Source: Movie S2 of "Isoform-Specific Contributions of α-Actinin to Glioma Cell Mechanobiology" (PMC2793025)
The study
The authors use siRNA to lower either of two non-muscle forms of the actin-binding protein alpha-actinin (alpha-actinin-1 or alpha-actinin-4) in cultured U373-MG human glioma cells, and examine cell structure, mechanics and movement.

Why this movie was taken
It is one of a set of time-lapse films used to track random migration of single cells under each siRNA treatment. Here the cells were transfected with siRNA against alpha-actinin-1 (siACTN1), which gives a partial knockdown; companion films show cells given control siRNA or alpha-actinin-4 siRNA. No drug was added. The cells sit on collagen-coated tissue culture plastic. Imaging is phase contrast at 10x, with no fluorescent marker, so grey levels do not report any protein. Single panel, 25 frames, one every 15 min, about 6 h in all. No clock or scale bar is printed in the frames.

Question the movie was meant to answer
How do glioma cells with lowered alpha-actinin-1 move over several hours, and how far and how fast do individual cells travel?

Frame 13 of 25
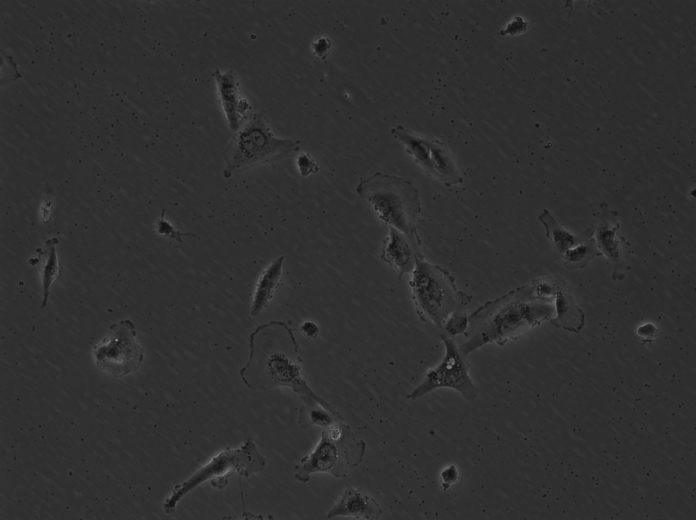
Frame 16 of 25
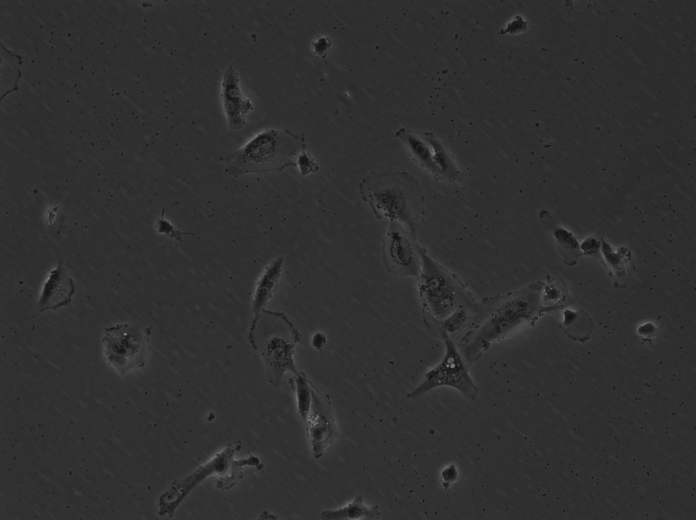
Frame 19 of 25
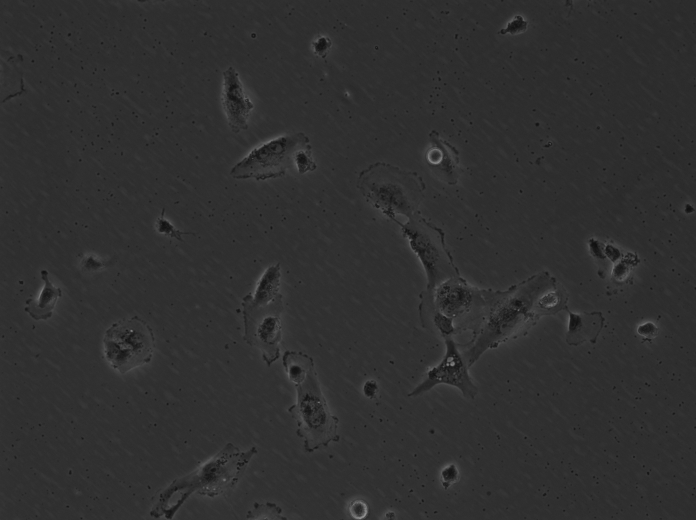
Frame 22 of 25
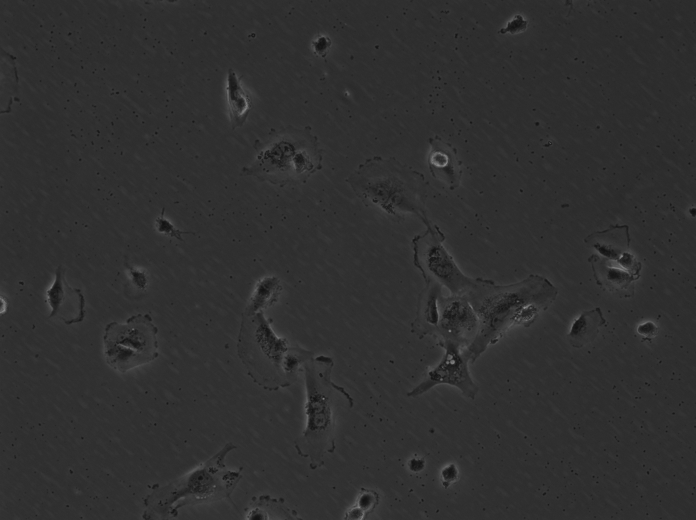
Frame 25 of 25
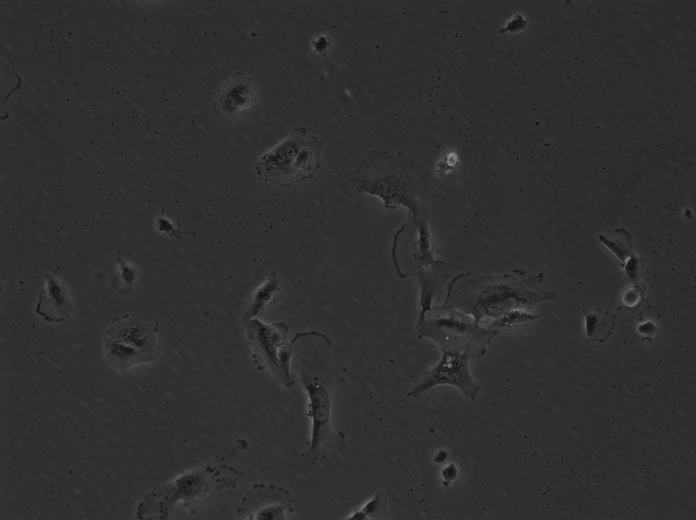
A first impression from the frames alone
A rounded cell looks double for one frame, its flat partner vanishes, and one shrinking bright body remains. Seen: one member is spherical by frame 18, two equal bright bodies touch at frame 20, and one lobed bright body is present at frames 21-22 while the flat partner remains beside it. The flat partner is gone at frame 23, where the bright body looks two-part. It is ring-within-ring at frame 24 and a small bright, granular remnant at frame 25. Inference: possible failed cytokinesis followed by death, joint rounding and death of both partners, or a cell-in-cell event (entosis). Established: entosis can follow loss of matrix grip or mitotic rounding, and alpha-actinin acts at both adhesions and the contractile ring. Loss of the flat cell within one 15 min interval is the least explained step.

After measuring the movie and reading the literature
Two touching cells round up into one clump
In one glioma cell pair, one cell balled up and looked double for a frame, and its flat neighbour then disappeared just as the ball grew and became two-part, so the neighbour probably balled up onto it rather than vanishing.

One pair of U373 glioma cells treated with siRNA against alpha-actinin-1 stays in contact for about four hours, separable as two cells from frame 7-8. At frame 18 the left cell is a sphere and the right one stays flat. At frame 20 the sphere is a figure-of-eight, and at frames 21-22 one two-lobed body. So far the first reader is right; the images are stable and not spliced.

What cannot be tested comes first: with no nuclear, membrane or viability label, neither death, nor internalisation, nor failed division can be shown.

The step called least explained, loss of the flat cell between frames 22 and 23, has an ordinary account. In that interval the bright body grows and shows two parts, a ring and a crescent. Its estimated volume rises about two-fold, against roughly 0.75-1.1 between frames for undisturbed single balls. No loose cell is in view. The neighbour probably rounded onto its partner, about 60%. Two measurements speak against this: a single ball in Movie S6 also doubles on this metric when it becomes three-lobed, and the focal volume falls by a third or more at frame 24. So the neighbour may instead have detached and been lost, about 30%.

At frame 25 a small bright ball lies beside a separate granular patch, which suggests the ring-in-ring of frame 24 was one body over another. Whether the patch is lysed or re-spreading is unknown, since the film ends; other balls re-spread in this film and in S7. Entosis is unlikely, about 7%: nesting lasts one frame, whereas published stages in adherent cells last hours. Mitotic entosis into adherent neighbours is already known in epithelial cells.

Was frame 20 a failed division? The one true mitosis measured here goes from a 15.2 px ball to a 12.2 px daughter; the focal ball is 13.1 px with 12.1 px lobes, too large for an equal split. That mildly favours a bleb or deforming cell, but half-pixel errors and a single comparison cell leave failed cytokinesis at about 30%.

Nothing ties this to alpha-actinin-1. It is one event; 0 of 5 other movies opened showed the whole sequence, by sampled frames only, and a ball that shrinks on or in a flat cell occurs in control siRNA. The source paper uses the films for migration speed only; Figure 1 shows fixed cells and blots.

Verdict: a real sequence in one pair, with its key step overread; probably ordinary rounding, with possible but unproven death.

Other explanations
Question A, what happened to the partner (sums to about 100%):
A1 rounded onto the clump, 60% (above).
A2 detached and lost between frames, with the bright body changing shape by itself, 30%. For: shape change alone can give a 2-fold jump (S6); the volume falls again at frame 24. Against: two parts again at frame 25; compact outline at frame 23; no loose cell in view.
A3 cell-in-cell (entosis), 7%. For: ring-in-ring at frame 24. Against: it lasts one frame; parts are side by side at frame 23 and separate at frame 25; published stages last hours. Vertical stacking looks the same.
A4 other, 3%.

Question B, the double body at frame 20:
B1 large bleb or deforming rounded cell, 55%. For: small ball (0.64 of the mitotic ball's volume) and lobes too large for an equal split.
B2 failed cytokinesis with furrow regression, 30%. For: the symmetric double shape resembles the true mitosis at frame 20, then one two-lobed body of about the starting size. Against: the sizes above; no nuclear marker.
B3 completed division, daughters seen end-on at frames 21-22, 15%.

Link to alpha-actinin-1 loss: not testable with one event; a ball that shrinks also occurs in control siRNA.

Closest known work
Nearest opened: PMC5624876 (passages), staged entosis in adherent A431 and MCF7. Same: phase-contrast ring-in-ring; outer cell rounds and later flattens while inner debris is visible. Differs: stages estimated at 1, 7, 3, 3 and more than 24 h with an obvious vacuole; here one 15 min frame.
PMC5505699 (opened, passages): mitotic rounding and reduced adhesion in Cdc42-depleted adherent epithelial cells lead to entosis into adherent neighbours. Same: a rounded cell next to a flat one after a knockdown. Differs: internalisation shown by fluorescence; here the parts come apart again.
PMC9816111 (not opened): entosis-like process with cytokinesis abnormalities in Pals1 mutants.
PMC11433389 (not opened): fission-yeast alpha-actinin in the ring.
PMC12384366 (not opened): contraction, blebbing and loss of adhesion in dying HeLa cells.
Left as new: only the particular pairing and order of events in one glioma pair. No paper on this was found in six searches plus one on alpha-actinin and cytokinesis; that is an absence in limited searches.

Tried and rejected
Splice or drift artefact: rejected. Fixed-threshold ball detector over five movies: misses visible balls and contrast differs between movies, so no rates are given. Texture mask: noisy, not used. Volume metric as proof of a second cell: weakened by its null test, since a single S6 ball also doubles on changing shape. The siCTL ball and high thresholds in S6/S7 were too poorly segmented to use. Mitosis calibration rests on one cell partly cut by the image edge. Pixel size is not given in the text read, so sizes stay in pixels.

